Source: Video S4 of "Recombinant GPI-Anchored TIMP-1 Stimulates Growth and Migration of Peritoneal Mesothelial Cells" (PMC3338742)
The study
The authors add a glycosylphosphatidylinositol (GPI) anchor to human TIMP-1, an inhibitor of matrix metalloproteinases, so that the protein inserts into cell membranes. They test what it does to primary human mesothelial cells isolated from omental tissue.

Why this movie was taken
It is one of five conditions in an in vitro wound assay (medium, vehicle, rhTIMP-1 at 14 ng/ml, TIMP-1-GPI at 7 or 14 ng/ml). This one is TIMP-1-GPI at 7 ng/ml. Cells were grown on both sides of a silicone culture insert with a 500 µm wall; removing it left a cell-free gap. Single panel, greyscale transmitted-light view, no fluorescent marker described. Two vertical white lines are drawn on the frames, at the gap borders in the first frame. The printed clock runs from about 0 to 23 h; the paper gives the imaging interval as both 7 and 10 min. Scale bar 100 µm. Filmed at 37°C with CO2.

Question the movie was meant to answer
In this treatment, how do the cells and the cell-free area change over about a day?

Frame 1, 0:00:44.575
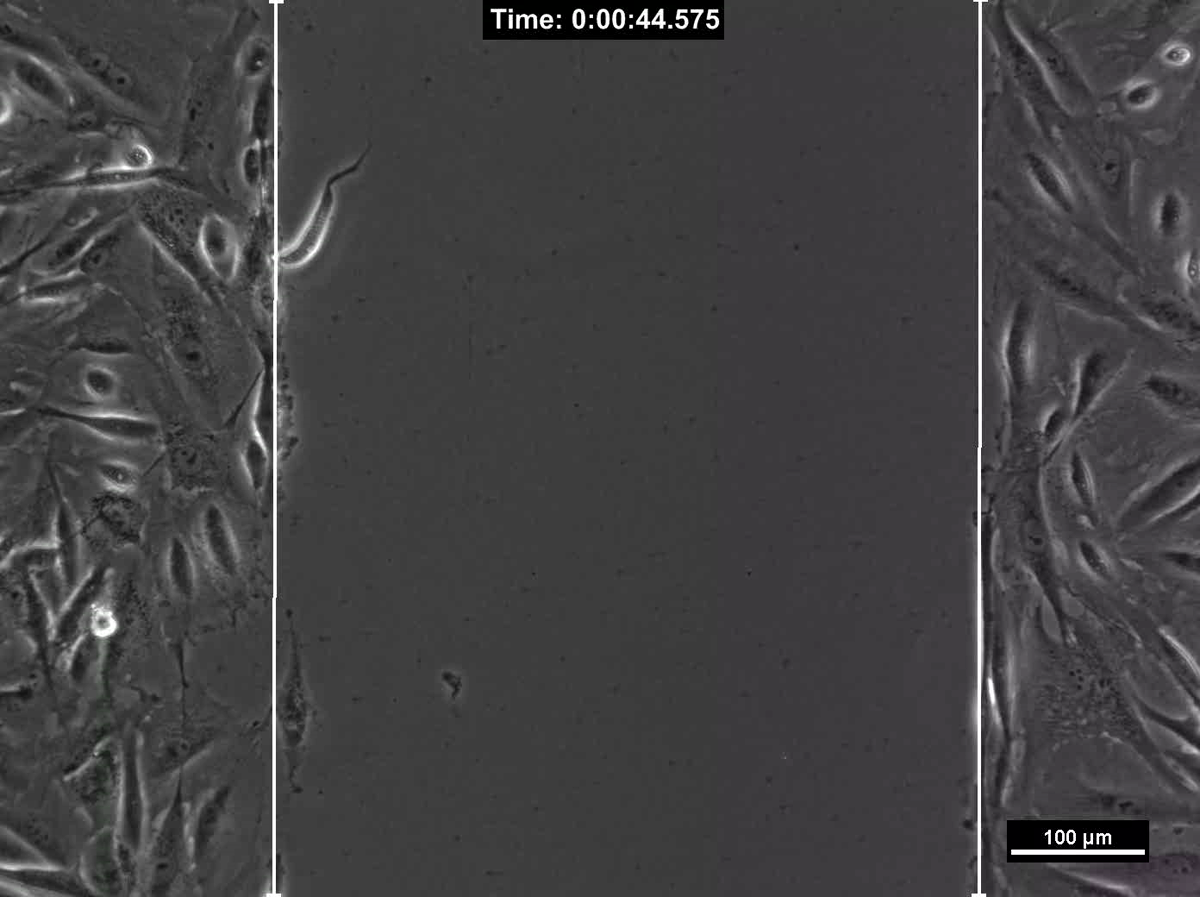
These are human mesothelial cells, which in the body form the thin, slippery lining of the peritoneum and omentum. When that lining is breached, surviving cells typically flatten, extend lamellipodia, loosen their contacts and migrate into the bare area, with division adding cells later. Matrix metalloproteinases can help by cutting matrix and adhesion proteins and by releasing growth factors at the cell surface. TIMP-1 blocks these enzymes, and its added GPI anchor should hold it in the outer membrane leaflet, close to where they act. The assay asks whether cells carrying it still repopulate a gap. Lifting out an insert opens that gap without scraping, so cells at the border gain free space with comparatively little injury.

At the start, both sheets are densely populated but not uniform cobblestone: broad, flat cells with clear nuclei and nucleoli lie among many spindle-shaped ones, a mesenchymal-like mix common in cultured mesothelium. A few compact, phase-bright cells are probably rounded or loosely attached. Border cells lie along the former wall, and the gap, roughly 500 µm wide, is almost empty. One slender cell already reaches past the border with a tapered process, and another lies flat just beyond it, but neither sheet has yet advanced as a front.

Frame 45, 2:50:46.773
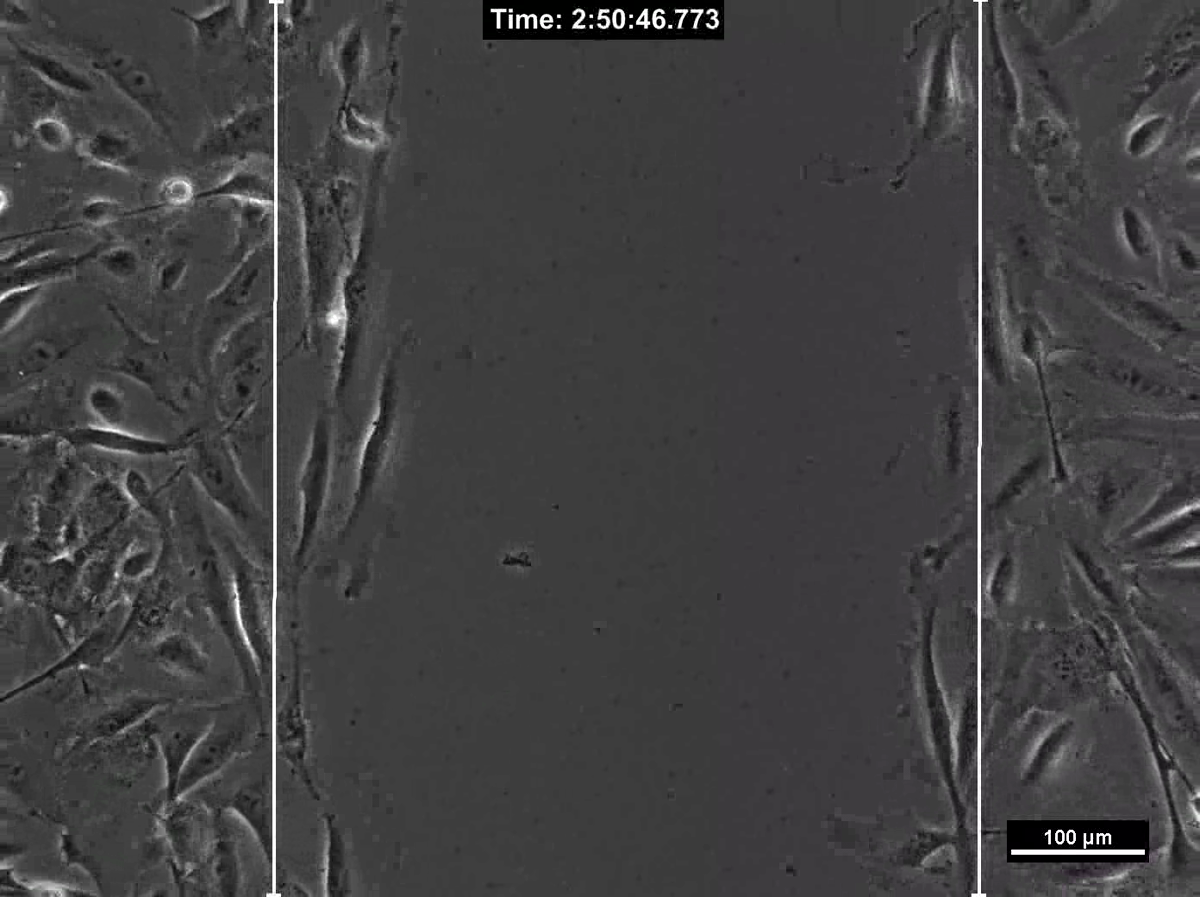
The border cells have switched to migration, and both sides are now moving in. On the left, cells first spread broad, ruffled lamellipodia into the gap, within the first hour; their nuclei and cell bodies then followed. This sequence fits Rac- and Arp2/3-driven actin pushing out the front, new adhesions gripping, and myosin pulling the rear along. The leading cells now lie up to roughly 80-90 µm past the old border. The right side started later and has sent out fewer cells, with thin, patchy protrusions.

Many leaders are spindle-shaped and lie along the border, so they seem to advance sideways behind a thin lamella, as loosely linked individuals rather than a tight sheet. No division is evident among them, so movement explains the early advance. TIMP-1-GPI at this dose does not prevent that start, though its effect on speed needs the controls.

The slender cell I described as reaching out instead shortened its process within an hour; it was probably partly detached, not a pioneer.

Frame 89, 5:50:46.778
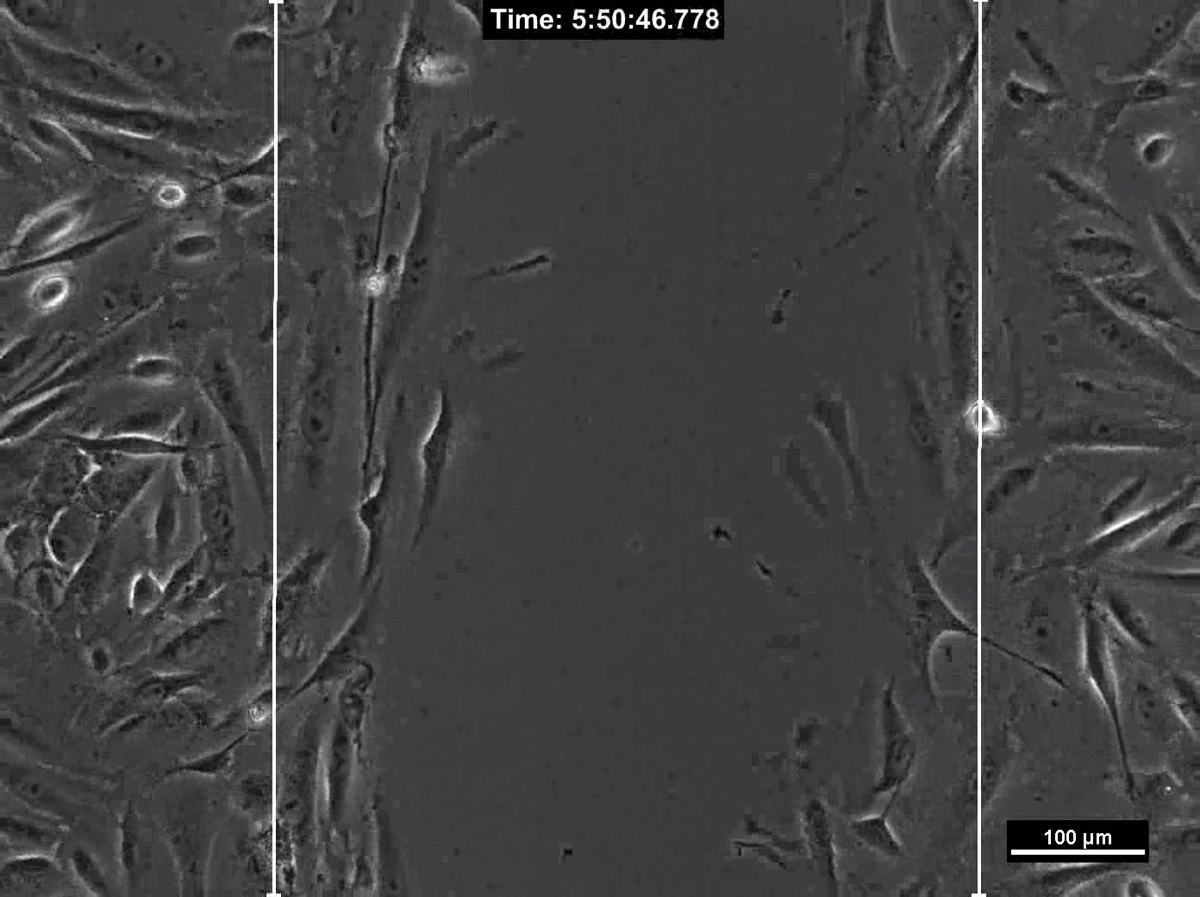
The right sheet is now well under way but still behind: its border cells have detached from the former wall, mostly one by one, and most bodies lie roughly 40-75 µm inside it. Only one spindle, low on that side, is as far in (about 115 µm) as the foremost left cells, at roughly 100-120 µm. Facing cell bodies are still about 335-380 µm apart. Dark ridges and tapered patches that appear and shift ahead of the right-hand bodies, up to about 150 µm from the border, are probably ruffles at the edges of lamellae too thin to see, so protrusion leads the bodies by a wide margin.

On the left, one leader flattened until its nucleus showed, then narrowed back to a spindle further in, consistent with spreading followed by contraction. Rear release seems slower. A neighbour there thinned into a long strand, and a right-hand cell, apparently from behind the border, still drags a tail across it.

Broad, flat cells now occupy the strip behind the left leaders, so following cells contribute. A bright, rounded cell newly visible at the right border could be entering division or loosely attached; no daughters are seen, so migration still explains the narrowing.

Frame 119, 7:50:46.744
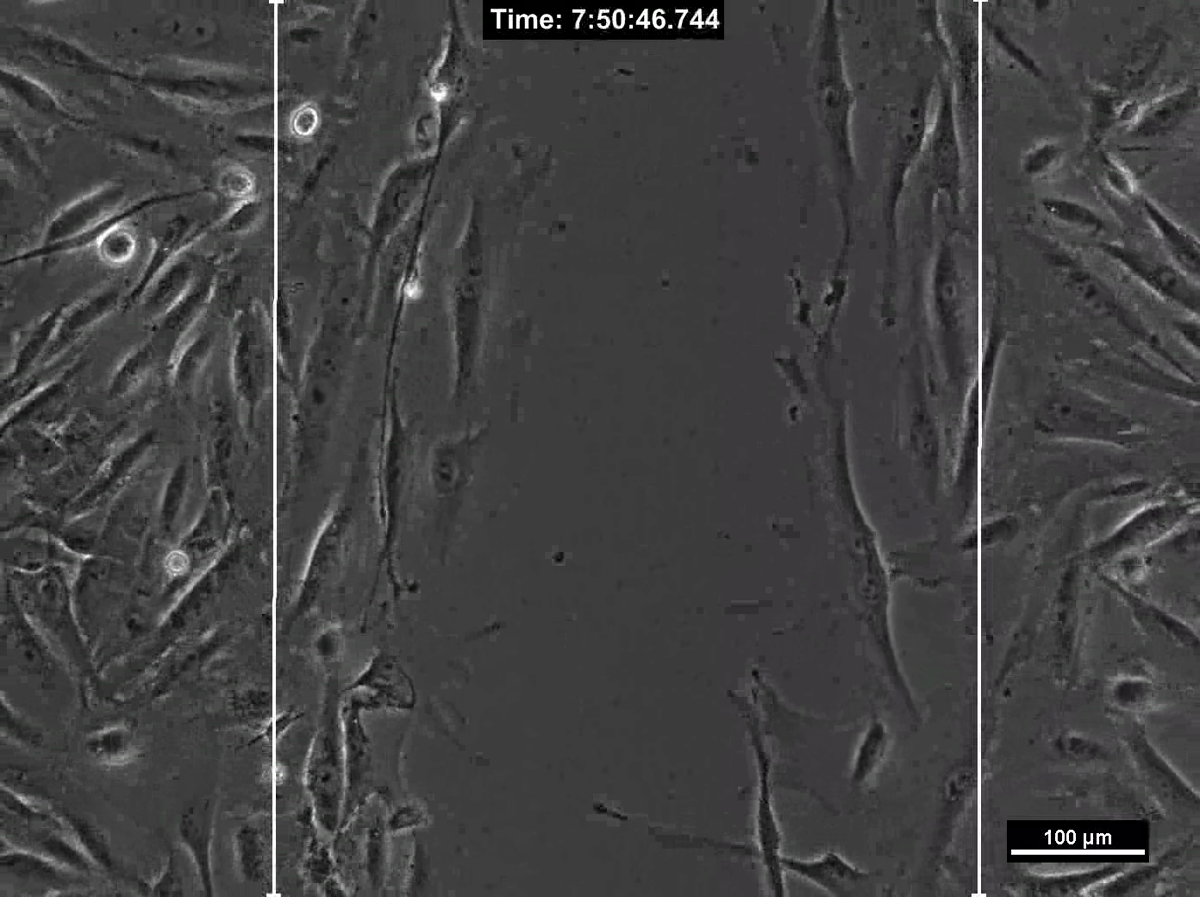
The leading cells are probing far ahead, but their bodies follow slowly, so exploration outpaces the real advance. An upper left leader's lamella narrowed into a stalk with a fan-like tip that crossed the middle of the gap, more than 250 µm past its border, then withdrew within about 40 minutes. Probably its adhesions were too weak to hold against contraction. Low on the right, another thin process also passed the midline and persists. Facing cell bodies remain roughly 260-310 µm apart, because the right-hand bodies have now moved in 80-150 µm and nearly match the left.

The right-hand cell with the trailing tail released it early, moved forward, then stretched along the border behind a long process; several neighbours also lie this way, which may spend movement sideways. The left leader has flattened again, repeating its spread-and-narrow cycle.

The bright cell at the right border lost its rounded form within 20 minutes without visible daughters, weakening the division reading.

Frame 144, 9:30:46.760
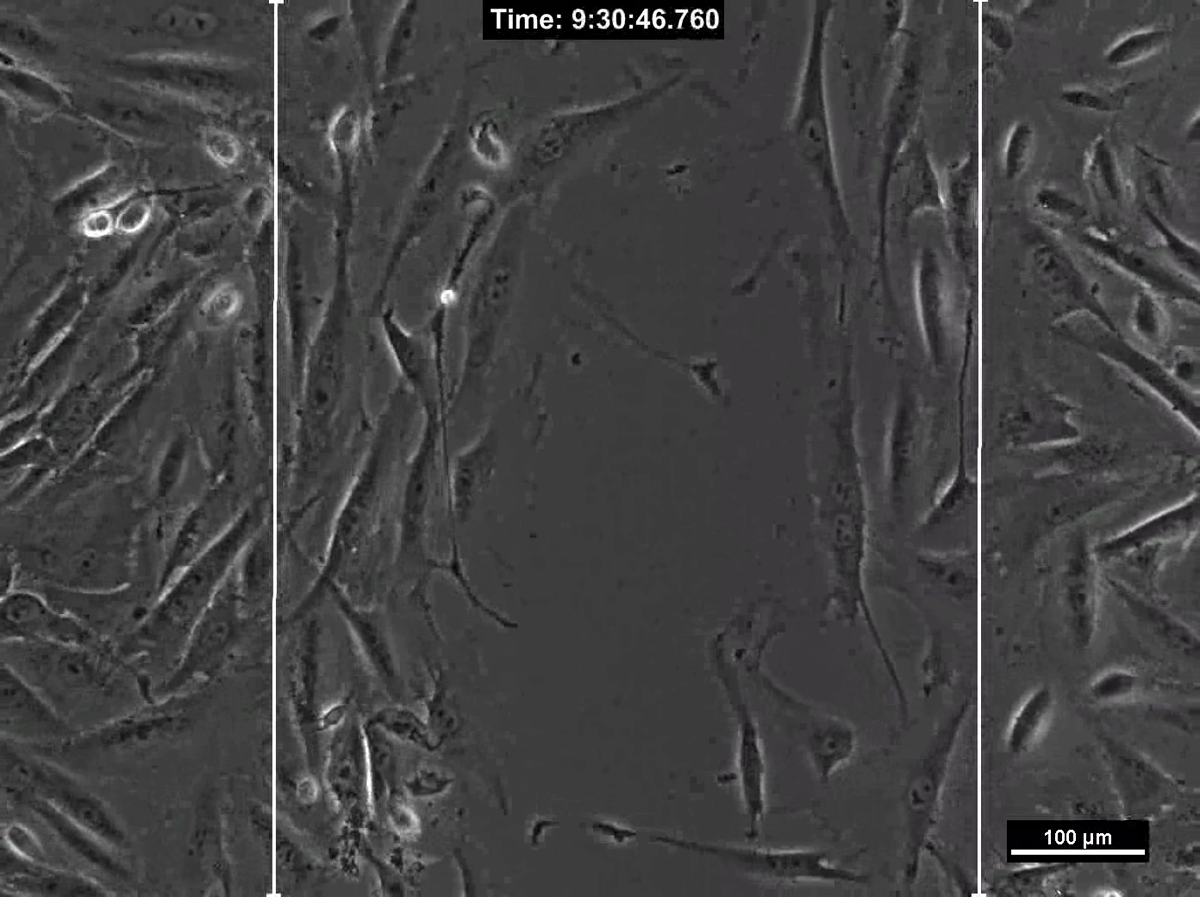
The upper left front is now turning exploration into real advance, although the reach itself still outpaces the bodies. From about 8:30 a left leader there flared a lamella toward the gap; its nucleus then followed, and now lies roughly 200 µm past the border with a tapered front beyond. This cell points across the gap, not along it, so its movement counts fully toward closure. A neighbouring leader has sent another thin, fan-tipped process past the midline. Low on the right, the persistent process is being followed by its cell body, as expected if its adhesions hold, unlike the one that withdrew. Facing bodies are about 190-270 µm apart, and closure remains uneven.

In the left sheet, about 100 µm behind the border, a rounded cell stayed single until 9:20 and is now two smaller, touching bright cells. This is probably cytokinesis, the first convincing division, though a chance neighbour is possible. It could not have driven the earlier narrowing, but suggests TIMP-1-GPI at this dose does not abolish proliferation.

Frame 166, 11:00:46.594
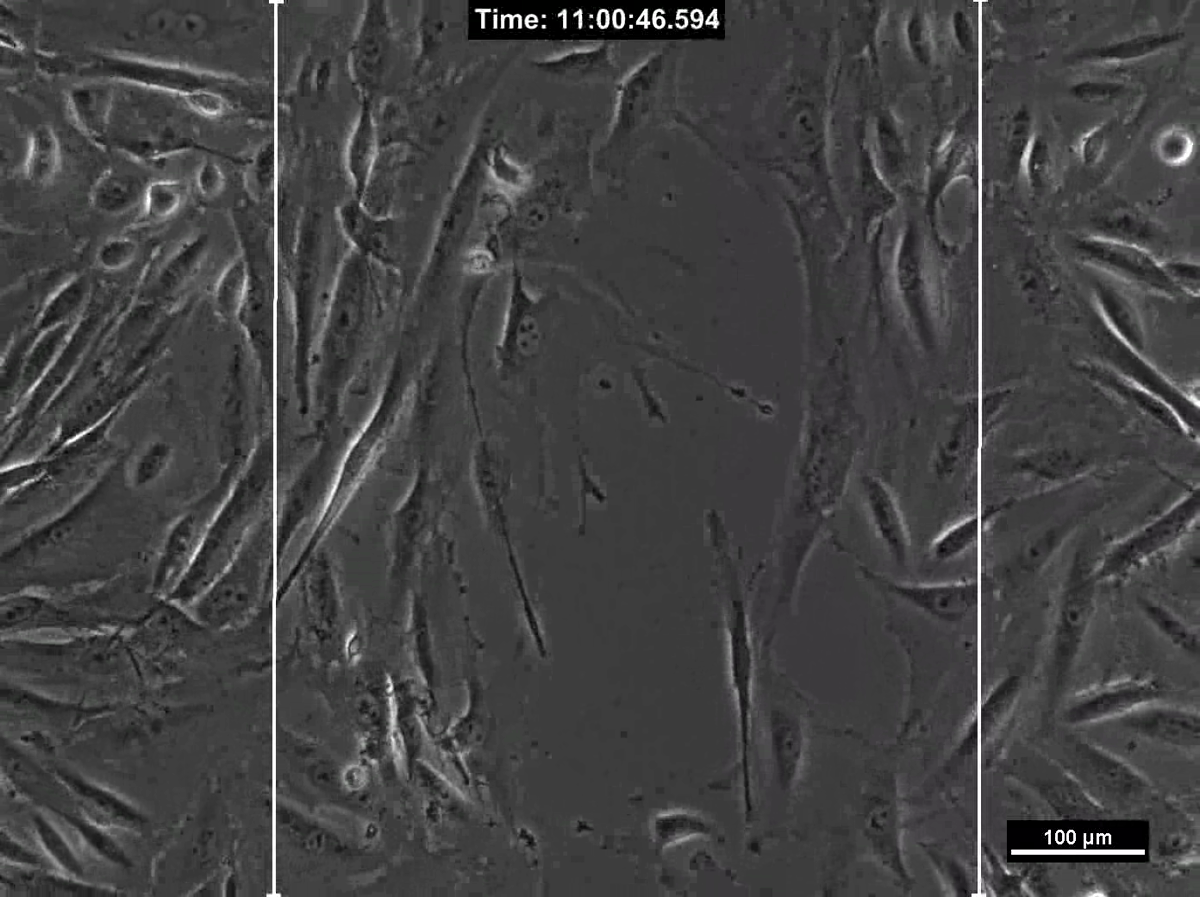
The system is gaining ground unevenly: some extensions pull their cells forward, while others turn or stall. Low on the right, the cell behind the persistent midline process has drawn in its front and rear and moved its body roughly 70 µm inward, as contraction against a firm front adhesion would do. Its spindle-shaped neighbour travelled a similar distance, but mostly along the gap. Higher on the right, cells flattened into a broad, nearly continuous edge.

The upper left leader, which I said was converting its reach into advance, gained nothing. Its front met a cell entering from the top, then withdrew; contact inhibition of locomotion is possible. A neighbour's process now nearly reaches the right edge, but has thinned without bringing a body. Facing bodies remain about 120-240 µm apart.

The paired bright cells in the left sheet flattened one after the other, as respreading daughters would, strengthening the division reading. A newly rounded right-sheet cell could be entering mitosis or loosely attached.

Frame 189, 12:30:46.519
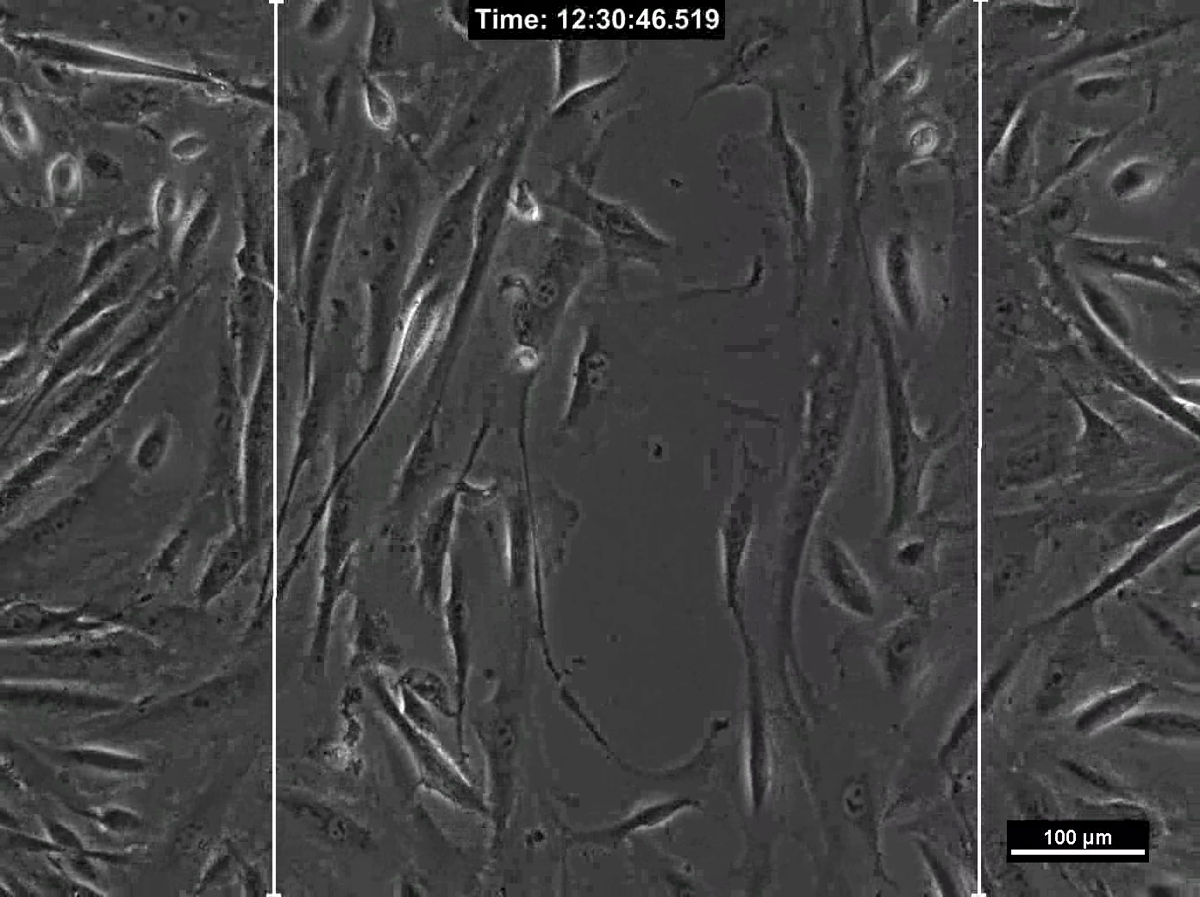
The gap is still narrowing, now by bodies filling in more than by far-reaching processes. Facing bodies are roughly 80-170 µm apart, closest near the top, where one right-edge cell narrowed into a spindle and moved inward. The upper left leader stayed flat and hardly moved, about 10 µm. The space ahead of it was taken instead by the cell that had come down from above and stopped it: that cell compacted at 11:10, spread again inside the gap within 10 minutes, and by 12:20 was a wedge pointing toward the right edge, its nucleus about 55 µm ahead of the leader's. One long process on this side withdrew and another reached almost as far; which of these neighbouring cells owns it is unclear, but such tips probably grip weakly.

Much movement still runs along the gap. On the left, a thick spindle cell slid its body about 100 µm along its own long axis, mostly parallel to the border, amid similarly aligned neighbours; mutual guidance by contact is likely. The low right spindle also moved mainly lengthwise.

A cell that entered from below likewise compacted and then spread, so free space is also occupied from outside the filmed edges.

The rounded right-sheet cell flattened without visible daughters, weakening the mitosis reading; migration still explains most closure.

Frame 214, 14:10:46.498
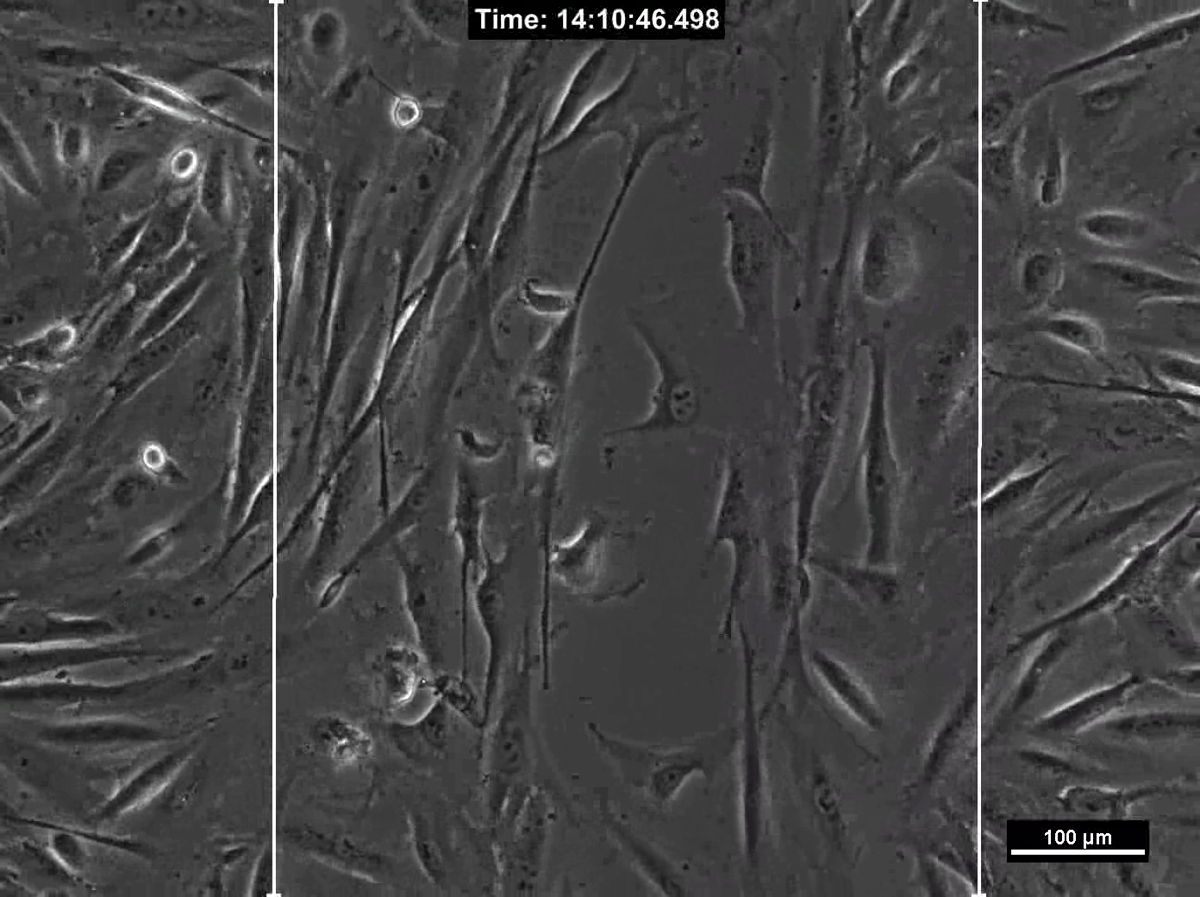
Individual cells, loose from either edge, are now crossing the open space. Within about 30 minutes, the wedge-shaped cell that had entered from above compacted, moved its nucleus roughly 70 µm across and flattened against the right edge. At 12:40 its compact body was continuous with the far-reaching process, so contraction probably pulled the body toward a firmly gripping front, after which spreading and neighbour contact slowed it.

A left-edge cell moved about 60 µm further into the gap and now stands alone there, crescent-shaped with its nucleus showing. Loose cell-cell adhesion probably lets such cells go. The low left process withdrew instead, while a cell from below spread into that region. Elsewhere, facing edges remain roughly 80-165 µm apart, so scattered cells now fill more than the sheets advance.

Division continues behind the border. In the left sheet a cell rounded from about 13:00, was a single bright oval at 13:20 and two equal, touching bright bodies at 13:30; one began flattening within 10-20 minutes, as a respreading daughter would, so this is probably cytokinesis. Another left-sheet cell rounded, loosened and rounded again beside a flat neighbour without splitting, which fits reversible loosening better.

